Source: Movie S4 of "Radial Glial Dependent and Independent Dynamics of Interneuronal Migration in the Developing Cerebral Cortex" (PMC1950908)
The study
The authors live-image interneurons and radial glia together in slices of embryonic mouse cerebral cortex, to ask what influence, if any, the radial glial scaffold has on how interneurons move within the developing cerebral wall.

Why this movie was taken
It is one of a set filming interneurons near radial glial processes. Embryonic day 16 Dlx5/6-cre-IRES-EGFP cortex was electroporated with BLBP promoter-DsRed2, cut into 200 µm coronal slices and kept in culture. Green: EGFP in interneurons generated in the ganglionic eminence. Red: DsRed2 in radial glia; only some radial glia are labelled. Confocal time-lapse, 20x objective, no drug or mutant treatment. One narrow vertical panel between black borders. A yellow and a white arrowhead mark two interneurons of interest. Total time 5.2 h in about 40 distinct frames, so roughly 8 min apart (calculated, not stated). No clock, scale bar or orientation label is visible in the frames seen, and the caption does not name the cortical layer.

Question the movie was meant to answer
How does each marked interneuron move over time, and what contact, if any, does it make with the red radial glial process?

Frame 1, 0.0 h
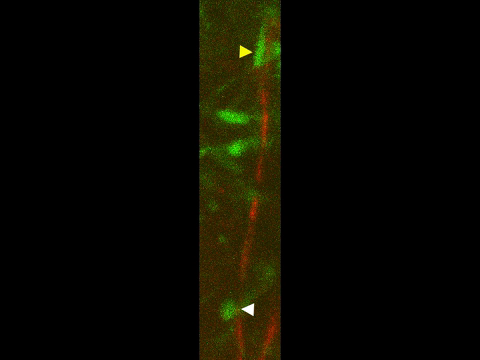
Two cell populations share this slice of embryonic cortex. Radial glia, a few of them reported by DsRed2, stretch long processes across the cerebral wall, and other work shows projection neurons climbing these fibres. EGFP marks interneurons born in the ganglionic eminence. They enter the cortex tangentially, typically by extending a leading process and then pulling the nucleus forward in steps, and many later turn radially. The experiment asks whether glial fibres influence those routes, as a track, a turning point or simply something to cross.

At the start, the interneurons are oriented in different ways around one main fibre. The yellow-arrowhead cell is spindle-shaped and nearly parallel to it, with a tapered end pointing along the radial axis, a posture that would suit radial movement. The white-arrowhead cell has a compact soma beside the fibre and perhaps a faint process slanting across it. Two unmarked interneurons lie crosswise, each with faint EGFP reaching toward the fibre, as expected of tangential migrants.

The fibre's gaps probably mark where it leaves the focal plane. Closeness here cannot prove membrane contact, and unlabelled glia surely lie nearby. One frame gives posture only, not direction of travel, and it does not show which end is pial.

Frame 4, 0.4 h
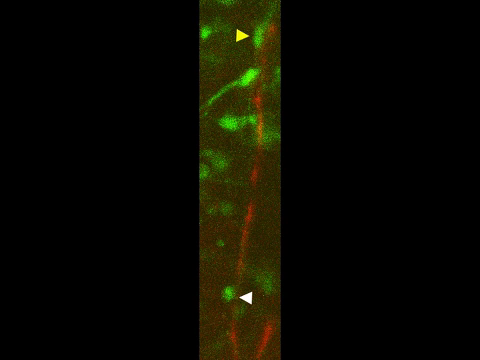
Interneurons are using the same motor cycle along different routes: some cross the radial glial fibre while both marked cells advance alongside it. The clearest crosser is an unmarked cell whose leading process already spanned the fibre just below the yellow-arrowhead cell. Its soma then shifted across within about one frame interval and now lies bright behind that process, as expected of nucleokinesis. One crosswise cell also slid up to the fibre and apparently passed it, now fainter on the far side. The other kept its soma in place while a swelling formed in its process at the fibre, perhaps the pre-nuclear swelling known from other migrating interneurons.

The yellow-arrowhead soma barely moved at first, then stepped along the fibre toward its tapered end, supporting that end as leading. The white-arrowhead soma also shifted that way, mostly in the last interval, more rounded and without a clear leading process. Side-by-side movement fits glial guidance, but unlabelled substrates could do the same.

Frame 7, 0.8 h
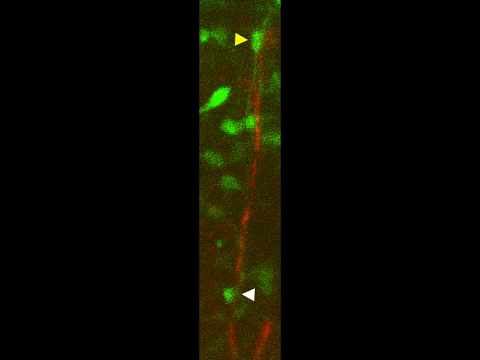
Two unmarked interneurons translocate their somata in opposite directions, so the fibre does not impose one heading. The bright crosser's soma first moves slightly as its leading process thickens, then leaps well over a body length along it, away from the fibre and leaving a tapered rear. This abrupt shift fits nucleokinesis: probably microtubules and dynein pull the nucleus forward while actomyosin contracts behind. Farther along, a fainter cell's soma jumps toward the fibre, apparently along a thin process already reaching that way.

The swelling at the fibre brightens and rounds as its soma edges closer, strengthening the pre-nuclear swelling reading, although two touching cells remain possible.

The yellow-arrowhead cell now shows a thin process beside the fibre, opposite its tapered end, so its polarity is less certain than I suggested. Its small soma shift partly matches drift shared by neighbours. The rounded white-arrowhead cell essentially pauses beside the fibre.

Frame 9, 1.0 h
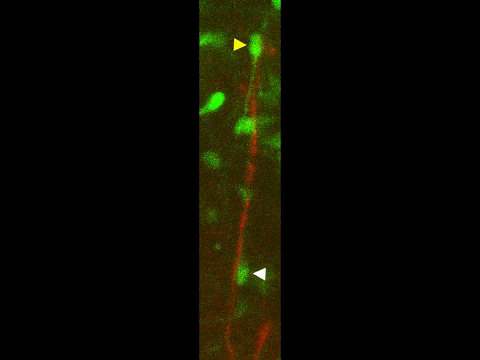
The white-arrowhead interneuron ends its pause by crossing the labelled fibre and aligning with it. Its rounded soma first becomes two-lobed, one lobe at its old side and one beyond the fibre, then gathers into an elongated body on the far side within about two frame intervals. This probably shows the nucleus squeezing into a forward dilation, and faint EGFP ahead along the fibre may be its leading process. The move opposes the slight drift of the cells above, so it is real. Whether it passes over or under the fibre, or grips it, is unresolved.

The crosswise interneuron's soma closes on its swelling and the two merge at the fibre, favouring pre-nuclear swelling over two touching cells. A fainter neighbour extends its tapered tip, then apparently jumps up to the fibre.

The yellow-arrowhead soma moves mostly with drift, but now tapers into a clearer process beside the fibre, possibly preparing to reverse. The bright crosser pauses, its rear now rounded.

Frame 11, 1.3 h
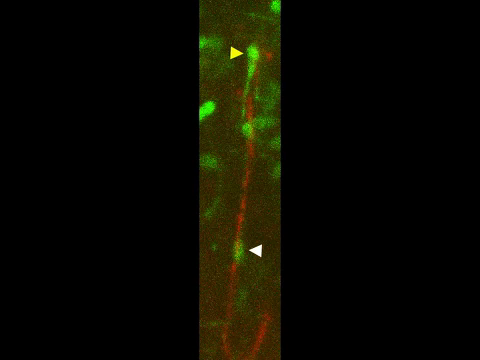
The white-arrowhead interneuron now migrates along the radial glial fibre, toward the yellow-arrowhead cell. Its front stretches first into a thin tip hugging the fibre. The tip then holds while the rear catches up, carrying the soma about one body length against the drift of the cells above. The tip supports the suspected leading process, and the soma now overlaps the fibre, as if using it as a track, though membrane contact remains unproven.

The yellow-arrowhead interneuron reinforces its reversal: its process toward the white-arrowhead cell thickens near the soma, while the soma shrinks and rounds. Cytoplasm is probably entering a forward dilation ahead of the nucleus, whose own shift remains largely drift. A faint strand on the fibre's other side could be a branch.

The crosswise interneuron instead passes the fibre: its near-side soma shrinks as EGFP strengthens beyond, probably nucleokinesis through the swelling. The bright crosser resumes moving away. The same fibre thus accommodates both radial alignment and tangential crossing.

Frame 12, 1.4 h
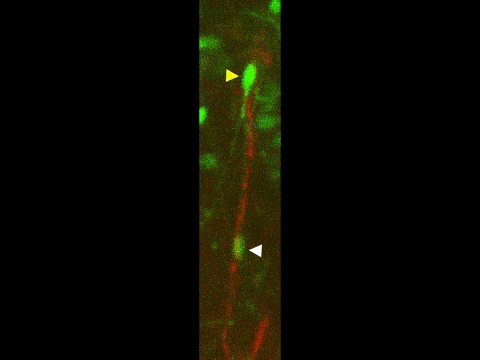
The yellow-arrowhead interneuron completes the reversal it had been preparing. Within roughly one frame interval its soma jumps about one body length into the process beside the radial glial fibre, while that process still reaches ahead. Its neighbours barely shift, so this is true translocation rather than drift. The small, round soma becomes a large spindle tapering into the process and leaves no visible trailing process, as expected if the nucleus has moved into the forward dilation, probably pulled by dynein and pushed by actomyosin at the rear. Some of its added brightness may come from a change in focal depth.

The white-arrowhead interneuron stays aligned on the fibre and advances only slightly. The two marked cells thus now face each other, so one fibre can accompany radial movement in either direction without dictating polarity.

The crosswise interneuron's near-side soma has vanished while its EGFP persists beyond the fibre, supporting a completed crossing. The bright crosser continues away.

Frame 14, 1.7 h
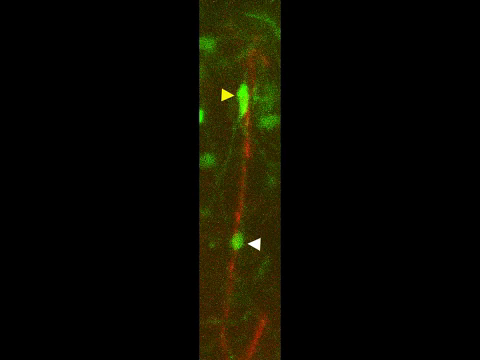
The yellow-arrowhead interneuron keeps moving in its reversed direction, advancing its soma by roughly two-thirds of a body length beside the radial glial fibre while neighbouring cells stay nearly still. The step is larger in the first interval than the second. The soma first tapers at the rear, then blunts there as its front broadens into the proximal leading process, consistent with the nucleus and cytoplasm moving forward and the rear contracting.

Ahead of the soma, EGFP now appears to fork: one faint strand follows the fibre and a longer, thinner one angles away. Branched leading processes let migrating interneurons sample alternative routes in other work, so this cell may be doing the same, although the angled strand could belong to another cell. If it is a branch, the cell is not committed to the fibre.

The white-arrowhead interneuron rounds up on the fibre, mainly by drawing in its rear, with little frontal advance. It is probably between translocation steps. The bright crosser is leaving the field.

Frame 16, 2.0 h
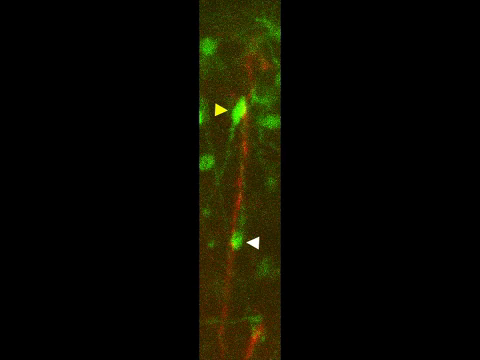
The yellow-arrowhead interneuron is choosing the path that leaves the radial glial fibre. The proximal part of the angled strand is now clearly continuous with its soma and thickens at its base, so that part is this cell's process; farther out, a thin process from a neighbouring interneuron meets it and the two cannot be told apart. The soma first bends toward its process, then tilts onto that axis while its rear still overlaps the fibre. It advances only about a third of a body length, so this is mainly reorientation. Cytoplasm and the microtubule-nucleus linkage are probably being redirected into the favoured process.

The white-arrowhead interneuron keeps its soma nearly in place but shows faint EGFP ahead beside the fibre, probably a leading process regrowing before another step.

Lower down, an interneuron whose soma is out of view pushes a thin process, already across the main fibre, on to the second labelled glial process. Its tip enlarges there and EGFP spreads along that process, probably a growth cone flattening or splitting on contact, although a passing cell could overlap.

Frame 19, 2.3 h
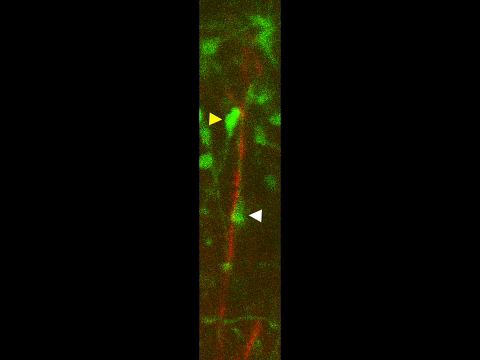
The white-arrowhead interneuron completes another nucleokinesis step along the radial glial fibre. EGFP first fills a swelling ahead of the soma, then the cell body jumps about one body length into it within roughly one frame interval. A small trailing remnant is left, gone by the next frame, and the soma then holds still. Swelling, jump and rear retraction support the regrowing leading process I suspected, and the fibre-hugging advance again suits a track. A thin EGFP strand beside the fibre now seems to continue ahead of this cell, so the strand I gave to the yellow-arrowhead cell as a branch may be this cell's leading process.

The yellow-arrowhead interneuron instead advances steadily, by about a third of a body length, and a gap opens between its soma and the fibre. The off-fibre process widens into a cone at its base, probably as cytoplasm enters before the nucleus follows.

The crosswise process lower down does not stop at the second glial process: its tip moves on beyond, leaving a thin neurite across both fibres. The EGFP that had spread along that glial process moves away separately. A small EGFP spot also appears on the fibre behind the white-arrowhead cell, its source unclear.

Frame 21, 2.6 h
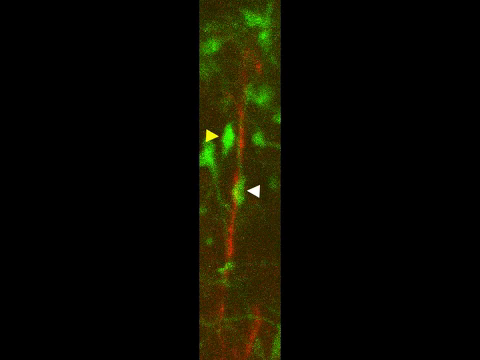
The white-arrowhead interneuron keeps migrating along the radial glial fibre, covering about one body length while nearby cells stay almost still. This advance is spread over both frame intervals rather than one jump, and the soma stretches along the fibre and overlaps it more. A faint EGFP strand beside the fibre still runs ahead of it, favouring that strand as its leading process.

The yellow-arrowhead interneuron heads the opposite way, speeding up to about two-thirds of a body length overall. Its blunt rear becomes tapered, and its soma now lies parallel to the fibre across a clear gap. It can therefore move radially without contacting this fibre, perhaps using unlabelled glia or neurites.

Two neighbouring interneurons converge into one elongated profile. Their process runs past the end of the yellow-arrowhead cell's process and on to the fibre behind the white-arrowhead cell, so interneurons also come close to each other's processes on these routes.

The EGFP spot becomes irregular and spans the fibre, possibly a growth cone crossing it.

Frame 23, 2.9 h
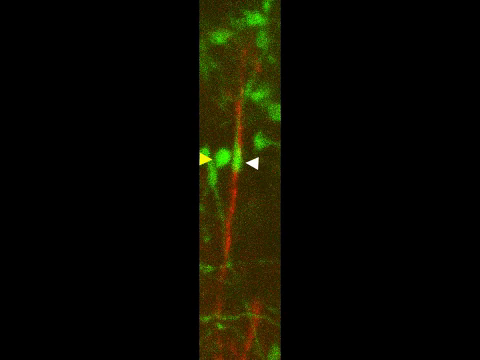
The two marked interneurons draw level while heading in opposite directions, and only one stays with the labelled glial fibre. The white-arrowhead cell again advances about one body length, faster in the first interval. Its soma narrows and its tapered front hugs the fibre, reinforcing the idea of a track and supporting the strand ahead as its leading process. The yellow-arrowhead cell travels less, slows and rounds up with a gap still separating it from the fibre, probably a pause between nuclear steps. Neither turns back at this close approach.

The neighbouring pair separates again: one interneuron's elongated soma shifts into its process toward the fibre while another soma stays behind, so that process is the moving cell's leading process.

The irregular EGFP structure leaves the fibre toward the yellow-arrowhead cell's side, with a small remnant at the crossing and a faint strand beyond. This favours a growth cone passing across, so neurite extension, like soma migration, need not follow this fibre.

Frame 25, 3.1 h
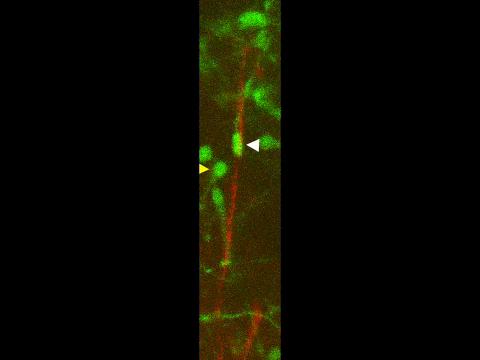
The two marked interneurons now separate along the radial axis, having passed without either changing direction. The white-arrowhead cell advances about half a body length, mainly by drawing in its rear while its front gains little. Its soma shortens and thickens against one side of the fibre, and faint EGFP continues ahead, so rear contraction probably follows the last forward step. The yellow-arrowhead cell ends its pause, moving slightly and then about half a body length. A faint process forms toward the neighbouring interneuron ahead, while a gap to the fibre persists, so another cell or an unlabelled substrate could support it.

That neighbour advances too, and its leading process bends to run beside the fibre: another cell may be joining this track. The EGFP spot at the crossing brightens as the off-fibre piece shrinks, weakening my passing growth-cone account; it could be this process's tip.

Beyond the white-arrowhead cell, an interneuron shifts away from the fibre into its crosswise process, so tangential movement continues.

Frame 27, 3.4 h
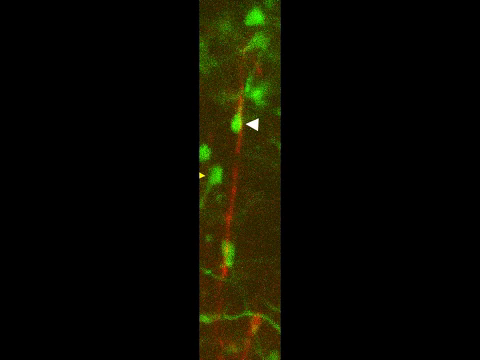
The neighbouring interneuron confirms that it has joined the labelled glial fibre, covering more than two body lengths in two fast steps, the first longer. Its soma first stretches into the process beside the fibre, then shortens and overlaps it, with most of the cell now on the opposite side. It thus follows the fibre while shifting around or across it. The EGFP spot can barely be separated from the front of the arriving soma, which suits a swelling in this cell's process but does not exclude another neurite. A thin strand now leaves the fibre just ahead, either this cell's leading process or a separate neurite.

The white-arrowhead interneuron travels the other way, about two-thirds of a body length and then less. Its soma elongates, then draws up its rear into a teardrop pointed along the fibre, as expected when contraction follows nuclear advance.

The yellow-arrowhead interneuron moves little, but its process lengthens away from the fibre. It is therefore not following its neighbour, as I had thought possible, and is probably exploring another substrate. The crosswise interneuron beyond the white-arrowhead cell leaves the field.

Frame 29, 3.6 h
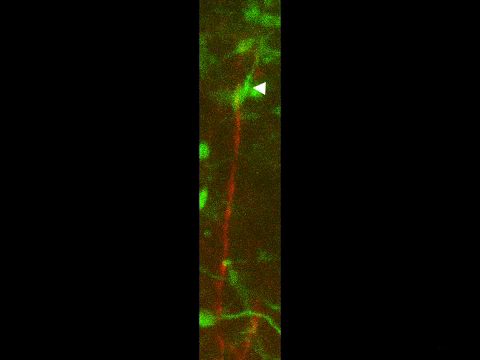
The white-arrowhead interneuron is now turning off the labelled glial fibre while still advancing. It first creeps forward as its front stretches along the fibre, then shifts nearly a body length within about one frame interval. Its rear stays on the fibre while its front merges with a slanting EGFP profile beside it, with a thin strand beyond. That profile adjoins the soma of a stationary neighbour and was there before the marked cell arrived, so it is more likely the neighbour's process than this cell's own dilation. The cell may therefore be leaving a glial track where it meets another interneuron, though overlap in depth could look the same.

The fibre-joining neighbour also departs: its soma holds, then is replaced by a fainter body stretched along the strand leading away from the fibre, so that strand was probably its leading process. An EGFP spot is left at the fibre. Another strand on the opposite side persists, so it is probably a separate neurite.

The yellow-arrowhead cell follows its off-fibre process to the field edge. Below, a crosswise soma advances toward the fibre along a process already spanning it.

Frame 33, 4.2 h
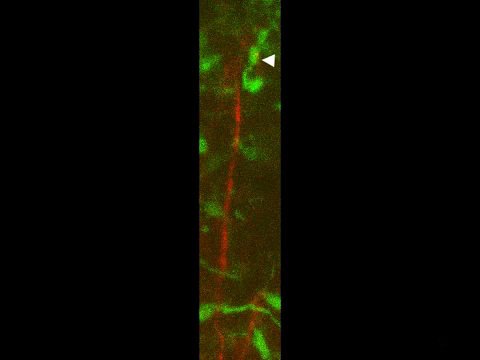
The white-arrowhead interneuron leaves the labelled glial fibre and continues along an off-fibre strand that was visible before its soma entered it. Its rear first holds on the fibre, then pulls up into a compact soma against the stationary neighbour. Within the next interval the cell stretches out well beyond, and it then advances less. This order suggests rear release followed by nucleokinesis, so the track was optional. The neighbour's bright, round soma stays behind, joined to a hooked strand running toward the departing cell. The hook may be the neighbour's own leading process or the marked cell's trailing one; either way, the marked cell passed close along another interneuron as it left the glia.

The neighbour that had joined the fibre now translocates to the second labelled glial process in uneven steps, overlaps it, and emerges on its far side. Its leftover spot on the first fibre disappears, consistent with trailing-end retraction.

The crosswise interneuron instead pauses, its leading process still spanning both fibres. Higher on the main fibre, a faint interneuron appears, its tip at the fibre.

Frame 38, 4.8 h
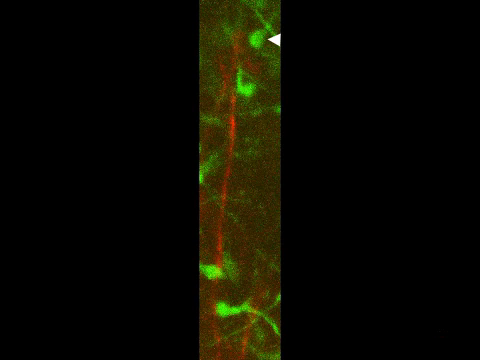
A faint interneuron switches from crossing the labelled glial fibre to migrating along it. It approaches from one side, threads a thin process along the fibre's opposite face, then shifts its soma through to that side and travels about a body length per frame away from the white-arrowhead cell. The process leads the turn, as expected if the nucleus follows the chosen branch.

Lower down, the crosswise interneuron ends its pause: its soma stretches to the fibre, rounds on it and passes, then slows as its process thickens at the second glial process, probably a new pre-nuclear swelling. Another cell's process, spanning the main fibre, first thickens on the far side. In the next frame that thickening has gone and a bright soma touches the near side, so its arrival goes with withdrawal of the process rather than a completed crossing. Crossing, tracking and stalling thus coexist within a short stretch of fibre.

The white-arrowhead interneuron draws in its rear, rounds up and then pauses off the fibre. The hooked strand stays with the stationary soma after this cell pulls away, so it is that second interneuron's own process, now ending freely beside the fibre.

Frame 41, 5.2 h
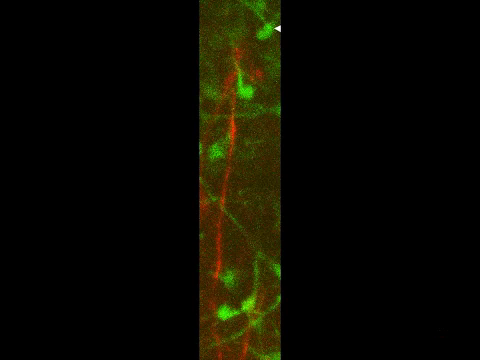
The crosswise interneuron is switching from crossing toward a radial route at the second labelled glial process. Its soma stays put while the swelling there enlarges and the bridge between them thins, so cytoplasm is probably moving ahead of the nucleus. Meanwhile, a branch from the swelling strengthens along the radial axis as the old crosswise branch fades, suggesting branch selection. The nucleus has not followed yet.

The white-arrowhead interneuron pauses until the last interval, then steps about two-thirds of a body length farther from the main fibre, into a swelling on an adjoining strand. That is probably its leading process, though another cell may overlap.

Another interneuron approaches the main fibre, then rounds up short of it with a faint process touching or overlapping it. The soma that had touched the fibre lower down backs away on the side it came from and leaves the field within about two intervals, so it neither attached nor crossed. The hooked process, which I described as ending freely, now extends along the fibre while its soma stays. Glial fibres here look like optional, briefly used substrates.

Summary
Interneurons moved by extending a leading process, often filling a swelling in it, and then translocating the soma in steps, the cycle described for these cells elsewhere (PMC7642122). DsRed2-labelled radial glial processes lay along some of their routes. The white-arrowhead cell began rounded beside the main fibre (0 h), crossed and aligned with it near 1.0 h, and followed it with pauses until about 3.4 h. It turned off at 3.6 h, beside another interneuron's process, and was clear of the fibre by 4.2 h. The yellow-arrowhead cell first edged along the fibre, then built a process at its opposite end and reversed (1.0–1.4 h). It travelled beside the fibre, separated from it by 2.3 h and reached the field edge around 3.6 h. The two passed in opposite directions near 2.9 h. Unmarked interneurons crossed the fibre throughout, some joined it briefly (3.4 and 4.8 h), and one touched it and backed away (4.8–5.2 h). The nuclear motor is inferred from soma shape, since neither nuclei nor the cytoskeleton was labelled. The fibre behaved as an optional route that did not set direction.

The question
The movie answers this partly. Movement is clear: the white-arrowhead cell advances along the fibre (1.3, 2.3 and 3.4 h) and ends away from it (5.2 h). The yellow-arrowhead cell reverses, runs alongside and then moves off it (1.3, 2.3 and 3.4 h). The white-arrowhead soma overlaps the fibre from about 1.3 to 3.8 h with its front hugging it, so contact is likely. The yellow-arrowhead soma overlaps it only from about 1.7 to 2.2 h, then keeps moving radially across a gap that widens to about a soma width by 3.4 h. Membrane contact and adhesion are not resolved at 20x, and unlabelled glia could have guided either cell. Guidance is therefore plausible but not proven. No frame marks the pia. In two companion movies (S3, S5) the ascending and inward cells move as expected if the pia is at the top; if this movie is oriented the same way, the white-arrowhead cell ascends and the yellow-arrowhead cell, after reversing, moves inward.

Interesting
1. Interneurons used one fibre in opposite directions and passed without turning (about 2.9 h). The fibre may offer adhesion, for which a review names gap junctions (PMC10538647), while other cues set polarity. I am confident of the opposite headings but not of the cause. Test: mark the pial side, label all glia, and disrupt candidate cues or adhesion molecules.

2. The yellow-arrowhead cell reversed by building a process at its former rear before its soma jumped (1.0–1.4 h). Brief polarity reversals are frequent in control interneurons in co-culture (PMC11412908), but this reversal lasted until the cell left view. Reversal may thus be branch selection at cell scale. I am fairly confident of the sequence. Test: image the centrosome and nucleus together, and block dynein or myosin II.

3. Leading processes enlarged where they met glia: before a soma crossing (0.4–1.3 h), at a probable growth cone that crossed the main fibre, spread at the second glial process and moved on (1.4–2.3 h), and perhaps before a radial turn at that second process (4.8–5.2 h). Glial contact could trigger swelling or route choice, but chance and overlapping cells remain possible, so confidence is low. Test: compare swelling positions with randomised crossings in fast, high-resolution three-dimensional imaging, then ablate single glial fibres.

